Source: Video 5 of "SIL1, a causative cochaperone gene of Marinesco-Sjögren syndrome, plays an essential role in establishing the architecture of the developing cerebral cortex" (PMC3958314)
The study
SIL1 mutations cause Marinesco-Sjögren syndrome, which includes mental retardation. SIL1 regulates the ER chaperone HSPA5. The authors silence SIL1 in embryonic mouse cortex by in utero electroporation and examine newborn neurons.

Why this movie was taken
It is a control for live imaging of single neurons, for comparison with SIL1-silenced cells. Cortical progenitors of ICR mouse embryos were electroporated at E14 with pCAG-EGFP plus empty pSUPER vector, so no gene is silenced. Coronal forebrain slices, 200 µm thick, were cut at E16 and cultured under a confocal microscope. Green is EGFP, filling electroporated cells and their progeny. Single narrow panel; a white arrowhead marks the followed cell. The methods give Z stacks every 15 min for 24 h, with focal planes merged over 50 µm. No clock or scale bar is visible, and tissue layers are not labelled.

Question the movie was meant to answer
How do the shape and position of a control cortical neuron change over the recording, if at all?

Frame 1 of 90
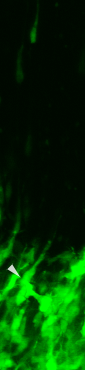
Newborn projection neurons are leaving the germinal zone of the embryonic cortex to build its layers. From other work, progenitors lining the ventricle produce neurons that pause as multipolar cells in the subventricular and lower intermediate zones, then become bipolar and climb radial glial fibres toward the pia (PMC5532600). A leading process grips the fibre, and microtubule and actomyosin forces bring the centrosome and then the nucleus up behind it, so the soma advances in steps. EGFP fills the cells electroporated two days earlier and their progeny; the empty vector leaves SIL1 intact, so this slice shows the normal programme against which silenced neurons can be judged.

At the start, most labelled cells are still packed in a dense band with processes in many directions, probably the intermediate zone and its border. A few early leavers lie far beyond it, each a slender soma with one thin process pointing away from the band, which suggests that the pia lies that way. The marked neuron sits near the band's outer edge, in a bright streak that tapers into a thick pia-ward process. Saturation and merged focal planes leave open how many cells share that streak, which of them owns the process, and whether the bridge to a bright neighbour is a real branch or mere overlap.

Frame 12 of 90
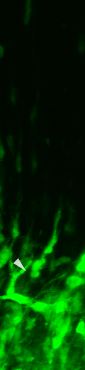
The marked neuron climbs to the band's outer edge, close behind another neuron on the same path. For most of the interval (about 2.75 h at 15 min per frame) the two overlap as one long streak with a pia-ward process that thickens and lengthens. By frame 12 a gap opens between them: the process belongs to the front neuron, which is becoming a spindle, and the marked cell is the short, rounded soma behind. Its rear stays stretched back into the band until frame 11, then comes forward by about one soma length in a single frame. So abrupt a release fits actomyosin contraction at the rear, which EGFP cannot report.

The bright mass in frame 1 also held a third cell, and the bridge probably belonged to it. That cell thins the bridge, rounds up with short spiky processes by frame 8, then stretches along the band's edge, as multipolar cells do before choosing an axis. Earlier leavers keep advancing, with one leaving the field, which supports the pia-ward direction.

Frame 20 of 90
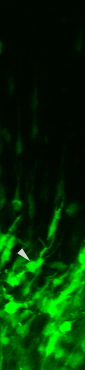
The marked neuron pauses at the band's outer edge while choosing a leading process, as the spindle-shaped neuron ahead draws clear of it and moves on toward the pia. The slice therefore lets one neuron go while the next, on the same path, waits.

After rounding up by frame 13, the marked soma stays almost stationary for about 2 h (at 15 min per frame), while thin twigs give way to a sturdier, forked process pointing pia-ward. That fits a cell becoming bipolar, with actin-driven branches tested and one probably stabilised by microtubules, but not yet pulling its nucleus forward.

The neighbour below draws in its rear and becomes compact with several short processes, and the cell lying along the band rounds up and sprouts new ones. Multipolar cells are thus still remodelling, while committed bipolar neurons advance.

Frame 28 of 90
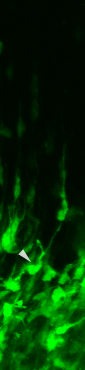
The marked neuron stays paused at the band's edge while its neighbours migrate, so the slice is permissive and the delay probably lies in the cell's own polarisation. Over another 2 h or so (at 15 min per frame) its soma barely moves; its pia-ward process keeps its base but remodels one end, finishing bent with a small swollen tip, probably a growth cone still probing for a hold.

The spindle-shaped neuron ahead advances mostly by frame 23, rounding its soma, then slows as its leading process fills out. A thin strand joins its rear to the base of the marked cell's process. It could be the front cell's trailing process, which in other work becomes the axon, or a second branch of the marked cell, since no boundary is visible. The front cell's unequal pace fits saltatory migration.

From deeper in the band, a dim neuron climbs to the marked cell's level. A multipolar cell below throws out a long sideways process by frame 25, then pulls it back into stubby lobes within about 30 min, consistent with actin-driven branches collapsing when not stabilised.

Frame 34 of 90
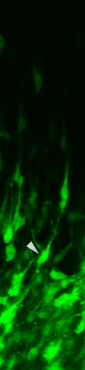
The marked neuron ends its pause and becomes bipolar, pulling its soma into the pia-ward process. Over about 1.5 h (at 15 min per frame), the process's curled end straightens into a fork; the soma narrows from frame 31 and advances mostly between frames 32 and 34, moving out of the band. One branch stays thin and angled aside, while the soma aligns with the other, which runs into the strand behind the spindle-shaped neuron. That alignment makes at least the strand's lower part more likely to be the marked cell's leading process, though overlap hides any boundary.

The neuron ahead keeps a rounded, nearly still soma until frame 32, then flows into its thickened leading process. A dim neuron nearer the pia collapses from two swellings into one compact, advancing soma, suggesting nucleokinesis, though overlapping cells are possible.

Deeper cells on the band's other flank swap sideways branches for long processes slanting pia-ward, while others still stretch sideways: polarisation is staggered cell by cell.

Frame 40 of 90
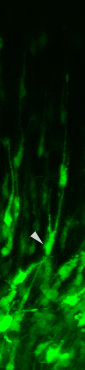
The marked neuron is now moving slowly as a bipolar cell with a forked leading process. Over about 1.5 h (at 15 min per frame), its soma advances only about half its length, while cytoplasm fills the process base up to the fork, mostly by frame 37. Both branches persist: one straightens pia-ward, while the other runs into the strand behind the neuron ahead, strengthening the case that its lower part belongs to the marked cell. Competing branches may be delaying a full nuclear step.

Nearer the pia, a dim neuron also forks, then its body shifts into one branch by frame 39, as expected if one branch wins the nucleus. The spindle-shaped neuron edges forward as its soma shortens.

Behind the marked cell, a neighbour rounds up, then a process joins it to the marked cell's rear from frame 37; either cell could own it. Another slender process converges there, perhaps along shared glia. An edge cell with sideways extensions becomes compact and slants pia-ward, consistent with polarisation.

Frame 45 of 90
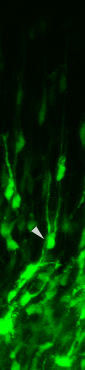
The marked neuron pauses again, gathering its soma beneath the fork rather than entering either branch. Over about 1.25 h (at 15 min per frame), its rear draws up and the soma becomes compact while its front barely moves. The freer branch lengthens pia-ward and thickens to rival the other, so neither has yet won the nucleus.

Neighbours show that the slice still supports full steps. A neuron nearer the pia, with one dominant leading process, flows its soma into the thickened base and re-forms it farther forward, mostly between frames 41 and 43. Behind the marked cell, the slender converging process proves to belong to a deeper neuron: its small swelling holds position until the soma arrives there by frame 43, as expected if a cytoplasmic dilation precedes the nucleus. Its straight process then fades as a curved branch strengthens.

The adjacent neighbour's process now splays into twigs and a side branch at the marked cell's rear, so it is probably that neighbour's own leading process.

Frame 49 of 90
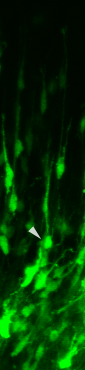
The marked neuron resolves its branch competition in favour of the freer process, but has not yet moved its nucleus. Over about 1 h (at 15 min per frame), the other branch thins, breaks into beads and disappears, mostly between frames 46 and 48. The survivor straightens, lengthens pia-ward and gains a swelling partway along, while the soma stays in place and rounds up. Microtubules and membrane are probably being redirected into one shaft; the swelling could be a cytoplasmic dilation, though EGFP cannot show the centrosome. Withdrawal clears most of the strand toward the neuron ahead, so its lower part was probably the marked cell's branch.

The deeper neuron completes this sequence: its curved branch straightens and thickens by frame 46, then the soma elongates into it and advances by frame 49, leaving a thin trailing process.

Nearer the pia, a long sideways branch shrinks after frame 47 as the tip beside it advances, another sign of branch selection, although overlap hides which cell owns it.

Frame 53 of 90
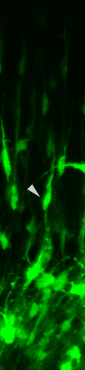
The marked neuron finally makes its nuclear step and leaves the band as a bipolar migrating cell, showing that loss of the competing branch came before translocation. Over about 1 h (at 15 min per frame), its rounded soma stretches into the surviving process by frame 50, covers most of the distance by frame 51, then slows and re-forms as a spindle. It advances two to three soma lengths while the leading tip hardly moves, so the cell body is consuming an existing process. It reaches the former swelling's position by about frame 52, strengthening the dilation reading; dynein pulling and actomyosin pushing from the rear probably drive it, as in other cortical neurons (PMC5532600). The rear draws into a thin, partly beaded trailing process, a possible future axon.

The neuron just ahead stays nearly still. Two processes rise from its front, but one runs on to a dimmer neuron nearer the pia and may be that cell's trailing process. From frame 51, a bright process enters sideways across it and thickens, its owner largely outside the field; contact is unproven in merged planes. In the band, a long oblique process disappears after frame 50, leaving compact cell bodies, so remodelling continues there.

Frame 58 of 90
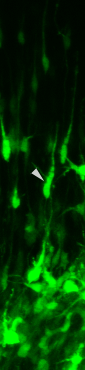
The marked neuron pauses after its nuclear step and prepares the next one, as expected of saltatory migration. Over about 1.25 h (at 15 min per frame), its soma gains less than a soma length while its leading process thickens and lengthens pia-ward. By frame 57 a neck separates the soma from a swelling just ahead, probably a new cytoplasmic dilation; the soma edges forward by frame 58. Its thin trailing process still reaches toward the band.

The neuron just ahead slims, extends one dominant leading process and advances after frame 55. The second process at its front now clearly continues to the dimmer neuron nearer the pia, as that cell's trailing process. Another pia-ward neuron advances almost steadily behind a long leading process, so pausing is not uniform.

The owner of the sideways process brings its soma into view around frame 55, keeping several branches. In the band, another cell reaches sideways, then retracts and rounds up by frame 57, so multipolar exploration continues.

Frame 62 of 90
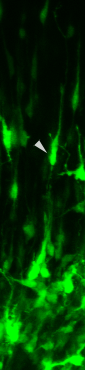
The marked neuron takes its next move as a fairly steady glide rather than a jump. Over about 1 h (at 15 min per frame), its soma advances about one and a half soma lengths in nearly equal increments while its leading tip extends by a similar distance, so growth at the front keeps pace with the nucleus, unlike the earlier step into an existing process. The soma bulges forward by frame 61, leaving a small rear knob that is drawn in by frame 62; actomyosin contraction behind the nucleus could do this. Its trailing process becomes faint and broken.

The neuron ahead moves faster, and the thin process at its rear in frame 59 does not follow it. That strand now links the sideways cell's branch to the marked neuron's leading process, thinning and beading; its owner is uncertain. In frame 60 it crosses straight over the leading process, so the short twig left on the far side is probably the strand's end rather than the marked cell's own branch. The sideways cell also raises a pia-ward branch, perhaps starting to polarise.

At the band's edge, a pia-ward shaft thickens above cell bodies that do not move. At least two bodies share its base, so it may combine several leading processes.

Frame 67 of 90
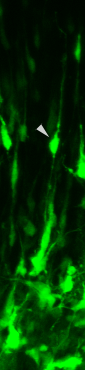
The marked neuron makes a short nuclear step and then pauses, while its leading process keeps growing. By frame 63 a neck separates the soma from a swelling just ahead. The two merge by frame 65 into a compact soma that hardly moves afterwards, gaining roughly half a soma length in about 1.25 h (at 15 min per frame), probably because the nucleus fills the dilation. The thickened part of the leading process extends much farther pia-ward, so front and nucleus are uncoupled again. The trailing process is continuous with a nearly stationary bead, suggesting it is left anchored as the soma advances.

The strand to the sideways cell breaks near frame 64 and shortens toward that cell, so it was probably that cell's branch. The neuron ahead advances fastest during frames 63 to 65, while another flank neuron waits, then stretches into its process. At the band's edge, the shared shaft fills further while the rearmost body stays fixed, and a dimmer soma climbs beside it, perhaps on shared glia. A deeper cell reshapes repeatedly without departing, though stress blebbing is possible.

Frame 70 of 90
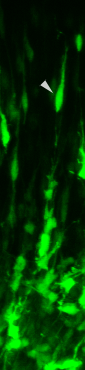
The marked neuron makes another full nuclear step, in two phases. In about the first 30 min (at 15 min per frame), cytoplasm fills the base of its leading process, turning neck and swelling into a continuous taper while the soma creeps forward. Between frames 69 and 70 the soma jumps roughly 1.5 soma lengths and re-forms as a spindle. The tip of its process gains only about a third of that distance, so the nucleus again mostly consumes existing process. This fits priming of the leading shaft, then rapid dynein pulling and actomyosin pushing, which EGFP cannot separate. Its trailing process stays behind, thin and beaded. The finer, bent strand beyond its tip probably belongs to the dim neuron farther on; it fades and leaves beads at the bend.

A dim neuron on the other flank narrows by frame 69, then advances over a new trailing process, repeating the pattern.

The band-edge shaft now separates into several bodies, the foremost bearing its own twigs, apparently climbing in file, perhaps along shared glia. The brightest soma finally moves up from its fixed rear by frame 70.

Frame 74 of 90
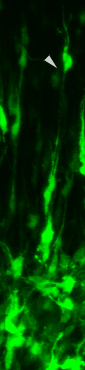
The marked neuron glides on almost without pausing after its nuclear jump, keeping soma and front in step. Over about 1 h (at 15 min per frame), its soma advances one and a half to two soma lengths, and its leading process extends pia-ward by a similar distance, so growth replaces the shaft that the nucleus consumes. By frames 73 to 74 a neck sets off a small swelling ahead of a shorter, lopsided soma, perhaps the next cytoplasmic dilation. The growing tip passes the beads left at the other strand's bend, which stay put.

Two dim neurons on the other flank also advance steadily, so gliding is not peculiar to the marked cell. In the file behind it, the two foremost bodies draw together into one spindle, whether one cell or overlapping neighbours; its sideways twigs disappear and fine pia-ward processes lengthen. A branched neuron on the near flank likewise gathers its twigs into a thick pia-ward process while its soma barely moves, consistent with polarisation preceding translocation.

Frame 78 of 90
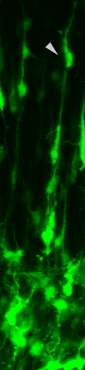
The marked neuron pauses its soma while its front keeps growing, loading the leading process for another step. Over about 1 h (at 15 min per frame) the soma barely advances, yet the process lengthens out of the field and thickens. By frame 78 cytoplasm fills its base and the lopsided soma has narrowed into it, resembling the priming before its last jump. The shaft behind it becomes stronger and continuous, but may combine its trailing process with the follower's leading process.

The spindle heading the file separates into two neurons, settling the overlap I left open: the foremost advances mostly between frames 75 and 77, while the other lags. The brightest body, whose two lobes may be overlapping cells, draws in its rear without moving, and a dim neuron beside it climbs until frame 76, then slows. On the other flank, a neuron advances until frame 77 towards a nearly stationary one.

In the band, a multipolar cell withdraws its sideways process by frame 75 and elongates pia-ward, perhaps polarising; by frame 78 a constriction divides it into two lobes, consistent with cell-body deformation or overlap.

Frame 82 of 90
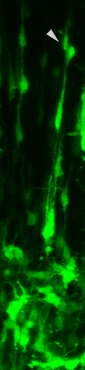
The marked neuron does not complete the jump its primed shape suggested. Over about 1 h (at 15 min per frame), its soma edges forward by frame 80, rounds up and bulges beside its leading shaft, then hardly moves. The distal process fades, so it may be shortening or leaving focus; priming does not immediately commit the nucleus.

The follower's soma climbs quickly at first, then more slowly, sheds its side twig and fills a tapered leading process reaching toward the marked cell's rear. Much of the shaft between them is therefore probably the follower's. Beside the stalled brightest body, a dim neuron glides to its own branch point with the sideways branch still extended, so a soma can advance before a branch is lost.

On the other flank, a neuron already creeping pia-ward draws in a long sideways process between frames 80 and 82 and becomes a spindle. That process springs from the side of its soma, not from its leading end, so its loss is a tidying of shape rather than a contest between leading branches.

In the band, the two lobes merge by frame 81 and the rear draws up, favouring one deforming cell, which then sprouts several processes, so its elongation did not lead to departure.

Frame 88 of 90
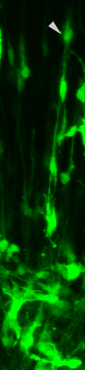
The marked neuron completes the nuclear step that had stalled, so priming delayed the jump rather than failing. In about 1.5 h (at 15 min per frame), nearly all its movement falls between frames 83 and 84: the soma bulging beside the shaft flows into it, moves up about one soma length and re-forms as a spindle, then pauses. Actomyosin contraction at the rear probably helps squeeze the nucleus forward.

The follower starts out of phase, becoming compact with a broad rear until frame 85, then narrowing and advancing, fastest by frame 88. Neighbours on one path therefore step independently.

From frame 84 the brightest body resolves into two neurons, and one climbs away by frame 88. The cell left behind keeps its rear fixed and bears short twigs, so the long processes were probably largely the climber's.

On the other flank, the neuron that drew in its sideways process speeds up and leaves the field pia-ward by about frame 86, and another advances sharply after frame 86. In the band, a multipolar cell draws in its twigs and rounds up, while another spreads branches sideways.

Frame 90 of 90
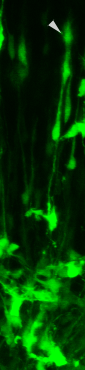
The marked neuron ends the recording in a pause: over about 30 min (at 15 min per frame), its soma hardly moves. Its followers keep climbing, so the path remains permissive. The first gains about one soma length, fastest after frame 89. The climber that left the fixed cell moves fastest before frame 89, drawing out a long trailing process, then slows and broadens its rear. A dim neuron beside them passes the sideways branch, whose apparent thick tip in frame 88 was partly overlap.

On the near flank, another neuron's soma stretches into its branch point by frame 89 and occupies it by frame 90 as the side twig disappears, consistent with nucleokinesis. The fixed cell throws out a branched sideways process instead, so it is still exploring.

Overall, this control neuron spends roughly the first half at the band's edge, selects one leading process, then migrates pia-ward in steps and glides. The movie shows no final settling or axon identity.

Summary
Newborn cortical neurons leave the germinal zone by polarising, extending a leading process toward the pia, probably along radial glia, and bringing the nucleus up behind it. At 15 min per frame, the 90 frames span about 22 h (frame 6 repeats frame 5). The marked neuron first climbs to the edge of a dense band, probably the intermediate zone, freeing its rear abruptly at frames 11–12 (about 2.75 h). From then until about 7.75 h (frame 32) its soma stays nearly still while its processes remodel. It then edges out behind a forked leading process and stalls below the fork. One branch disappears at 11.25–11.75 h (frames 46–48), and the soma moves into the survivor at about 12–12.5 h (frames 49–51). It then alternates pauses, glides (near 15 and 18 h) and jumps (near 17.25 and 20.5 h), ending in a pause. Actomyosin and dynein probably drive these moves, but EGFP reports only cell shape. Neighbours polarise and advance on their own schedules, while multipolar cells in the band keep exploring.

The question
This control neuron changes both shape and position. It is rounded with several processes at the band's edge (frame 20), bipolar with a forked leading process by frame 34, and left with one main leading process after frame 48. Its soma is a migrating spindle by frame 53, then repeatedly shortens and elongates as it travels pia-ward (frames 58, 74, 90). Between frames 32 and 90 the soma covers nearly two-thirds of the field, roughly 15 rounded-soma lengths. The movie answers clearly for this cell after frame 12. Before that, overlapping cells hide its outline. Absolute speed and layer position remain unmeasured without a scale bar or layer markers. One control cell cannot show the effect of SIL1 silencing.

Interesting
1. In the marked cell, loss of one leading branch precedes the first jump (frames 46–51), so a competing branch may hold the nucleus back. Branch loss is not a general requirement: the same cell edged forward while forked (frames 33–40), and a dim neuron reached its branch point with the branch still extended (frames 79–82). The order is clear in one case, cause unproven. Test: laser-cut one branch and see whether the soma advances sooner.

2. The soma uses two modes: jumps into mostly existing process (frames 49–51, 69–70) and glides matched by front growth (frames 58–62, 70–74). In other cortical neurons, a dilation forms, the nucleus elongates into it and the cycle repeats (PMC5532600). A primed shape can also stall, as in frames 78–84, suggesting a separate trigger for translocation. I am moderately confident; focus affects tip length. Test: label centrosome and nucleus, image every minute, and inhibit myosin II or dynein.

3. Several neurons climb one path but step out of phase (frames 74–90), as the marked cell and the neuron ahead of it already did (frames 12–28). They may share a glial fibre while each controls its own motor cycle. Asynchrony is fairly clear; shared glia is a guess in merged planes. Test: label radial glia in a second colour, keep the Z stacks, and ablate a leader to see whether followers change pace.

